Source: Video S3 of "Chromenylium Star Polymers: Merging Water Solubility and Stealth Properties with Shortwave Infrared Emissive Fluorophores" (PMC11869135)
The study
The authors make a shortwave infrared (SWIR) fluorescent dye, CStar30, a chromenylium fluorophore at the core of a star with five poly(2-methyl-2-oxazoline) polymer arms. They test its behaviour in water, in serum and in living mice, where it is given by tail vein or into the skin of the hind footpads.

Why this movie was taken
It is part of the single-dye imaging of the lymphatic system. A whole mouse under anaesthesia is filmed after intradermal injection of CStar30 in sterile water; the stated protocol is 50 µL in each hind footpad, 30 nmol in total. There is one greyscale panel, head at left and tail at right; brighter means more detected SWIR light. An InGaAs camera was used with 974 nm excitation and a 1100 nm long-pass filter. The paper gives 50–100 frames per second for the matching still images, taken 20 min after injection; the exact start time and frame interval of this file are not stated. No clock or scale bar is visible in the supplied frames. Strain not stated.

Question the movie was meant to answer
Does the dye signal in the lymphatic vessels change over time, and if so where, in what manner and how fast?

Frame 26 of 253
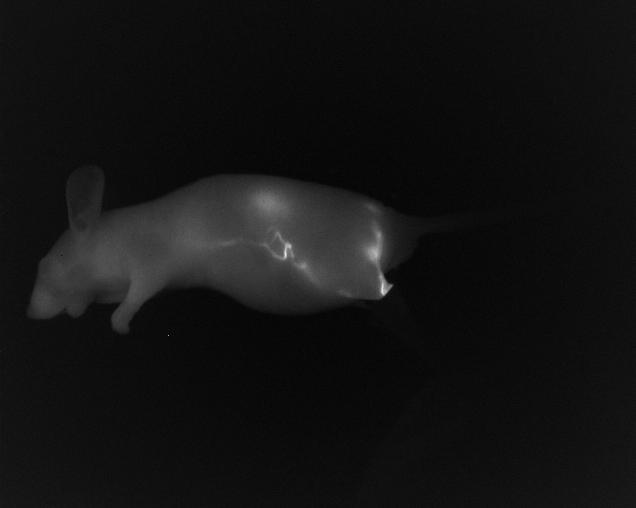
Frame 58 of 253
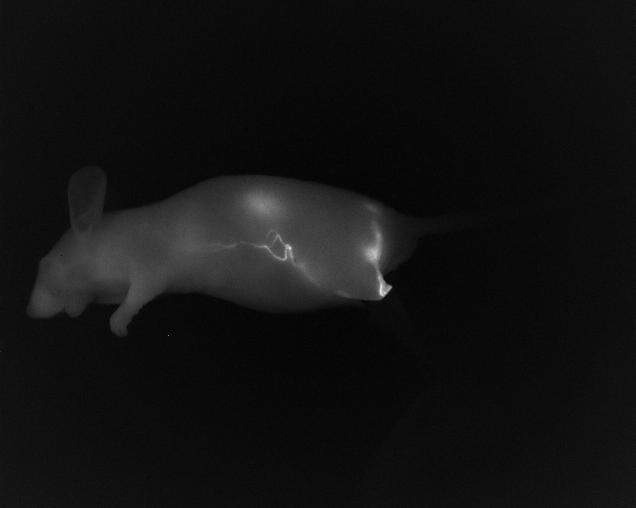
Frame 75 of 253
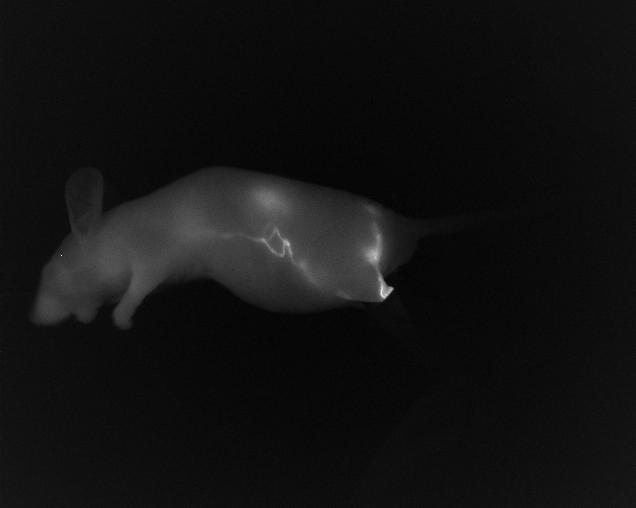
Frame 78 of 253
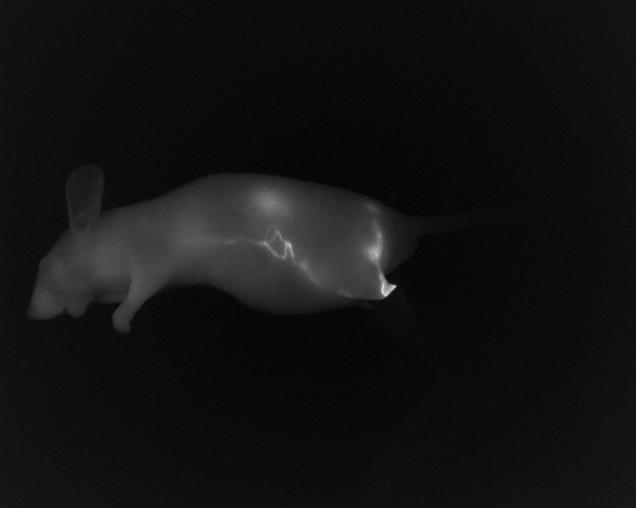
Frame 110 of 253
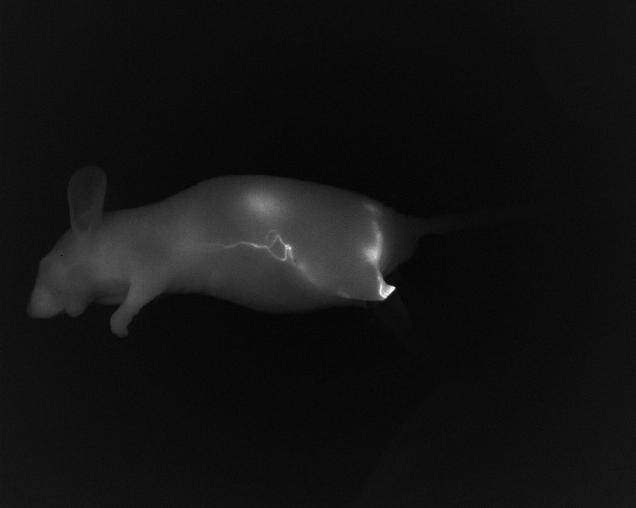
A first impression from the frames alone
Dye leaves the loop toward the axilla as discrete packets, and the upstream segment fills and empties twice. Frames: the bead fades between about 26 and 50. The junction and the vessel in front of the loop brighten by about 82-110, and that packet slides toward the axilla. The bead refills from about 120 to 170 and fades again from about 175, and a second load stands in front of the loop by 253. Knowledge: lymphatic muscle and valves produce phasic one-way transport. Inference: this is intrinsic pumping made visible through intact skin in an untouched flank vessel. Only about one and a half cycles are recorded and no wall motion is seen, so the pump itself is inferred.

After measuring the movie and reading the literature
Lymph dye pulses along a mouse's flank
In one anaesthetised mouse, dye in a lymph vessel under the flank skin moves toward the armpit as one complete pulse with a second one loading behind it, which looks like ordinary lymph pumping and is already reported in the source paper, although its published speed appears to include time when the dye was standing still.

A lymph vessel runs under the mouse's flank from groin to axilla, passing a bright bead, a sharp bend and a small loop. The first reader said dye leaves the loop in packets while the segment behind fills and empties twice. The pixels largely agree, in one vessel of one mouse: one complete packet, a second still loading, two emptyings and one refill. The cause is untested, because nothing was blocked and no wall motion is visible.

I registered the flank and masked five gasps. Nearby skin stays flat while the vessel changes by 15-40 grey levels against noise below one. The bead falls from 121 to 104, refills to 136 and falls to 112. The ventral arm empties, partly refills and empties again. The bend does not follow: it mostly declines. The junction in front of the loop peaks at frames 87 and 248. Ahead of it the packet moves toward the axilla at about 0.48 px per frame. Loss behind matches gain ahead over frames 20-50, less well later.

Segmental lymphatic pumping is the best explanation, at about 70%. This vessel is known to contract (PMC4785392), and SWIR boluses through skin have been timed in rats (PMC11425400). Against it, a single 3 s interval at the stated 50 fps would be about three times the published rate, and lag estimates scatter from 132 to 190 frames. The interval is also about three breaths, so breathing may set the timing, although the packet moves steadily between gasps and two gasps pass without emptying the mid ventral arm.

The finding is not new. The paper says the dye pulses, plots a pulse across this vessel and gives a speed from this movie. What remains is a correction. Its interval starts while dye is still loading at the junction and appears to end on a standing residue, so 2.5 mm/s includes waiting. The text prints mm/min, and the scale bars in Figure S20 disagree with each other and with the 7 mm label. Depending on scale, the moving packet runs at about 4-6 mm/s.

A backward refill of the bead is possible but weak. Peak times shift toward the groin in one breath-free stretch, yet the bead's brightest point does not move in those frames and the bead was rising earlier. Supply from below, blur or pose would look alike. No other movie can test it.

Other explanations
1. Breathing as the driver or pacemaker, about 18%. FOR: gasps start every 46-53 frames, so one interval is about three gasps; the mid ventral arm starts emptying beside gasps 2 and 5 (about 78 and 223). AGAINST: it does not empty at gasps 3 and 4, and the packet moves steadily between gasps. Timing by breath is not excluded.
2. Passive pulses from injection load, about 8%. FOR: footpad volume load 20 min earlier. AGAINST: the thigh-side end of the trace (arc 4-16) changes by only a few grey levels, though it lies deep and is blurred.
3. Motion or pose artefact, under 3%. AGAINST: changes persist in quiet frames with mean residual shift under 0.3 px and flat skin controls. A pose change may still affect the bead, whose centroid moves 1.5 px across gasp 4.
4. Bleaching or display scaling, under 1%: vessel signals rise and fall while skin is stable. The footpad does saturate, but it is not used.

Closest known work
Nearest: PMC11869135 (source, opened): same movie, reports the pulse and one speed. Left over: the segment cycle, the second load, and the criticism of the speed.
PMC4785392 (opened): contractions and valve function in the mouse flank groin-to-axilla collector, 6.5 per min, with drug tests; says earlier non-invasive work measured packet frequency and velocity. Differs in surgical exposure and node infusion for most data. It leaves nothing new in kind.
PMC11425400 (opened): SWIR boluses through intact skin in rat abdominal lymphatics, 6.4-7.1 mm/s.
PMC9982568 (opened): SWIR imaging of segmental contracting sections in rat tail.
PMC12148206 (opened): isolated rat mesenteric lymphatics, contraction waves normally biased backward.
PMC5897414 (opened): cites Kwon 2014 and Robinson 2013 for velocity and propulsion frequency in mouse abdominal lymphatics; I could not open those (guessed ids failed).

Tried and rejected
Rejected: whole-body motion, display scaling, bleaching, duplicated frames. Rejected as a simple form: one emptying per breath; breath timing at one in three not rejected. The bead shift across gasp 4 made me use quiet frames only for the upstream-order test, and the raw peak position did not support it. A stable period was not obtained: lags scatter from 132 to 190 frames. First crop missed the loop, redone. Other movies cannot test repetition.

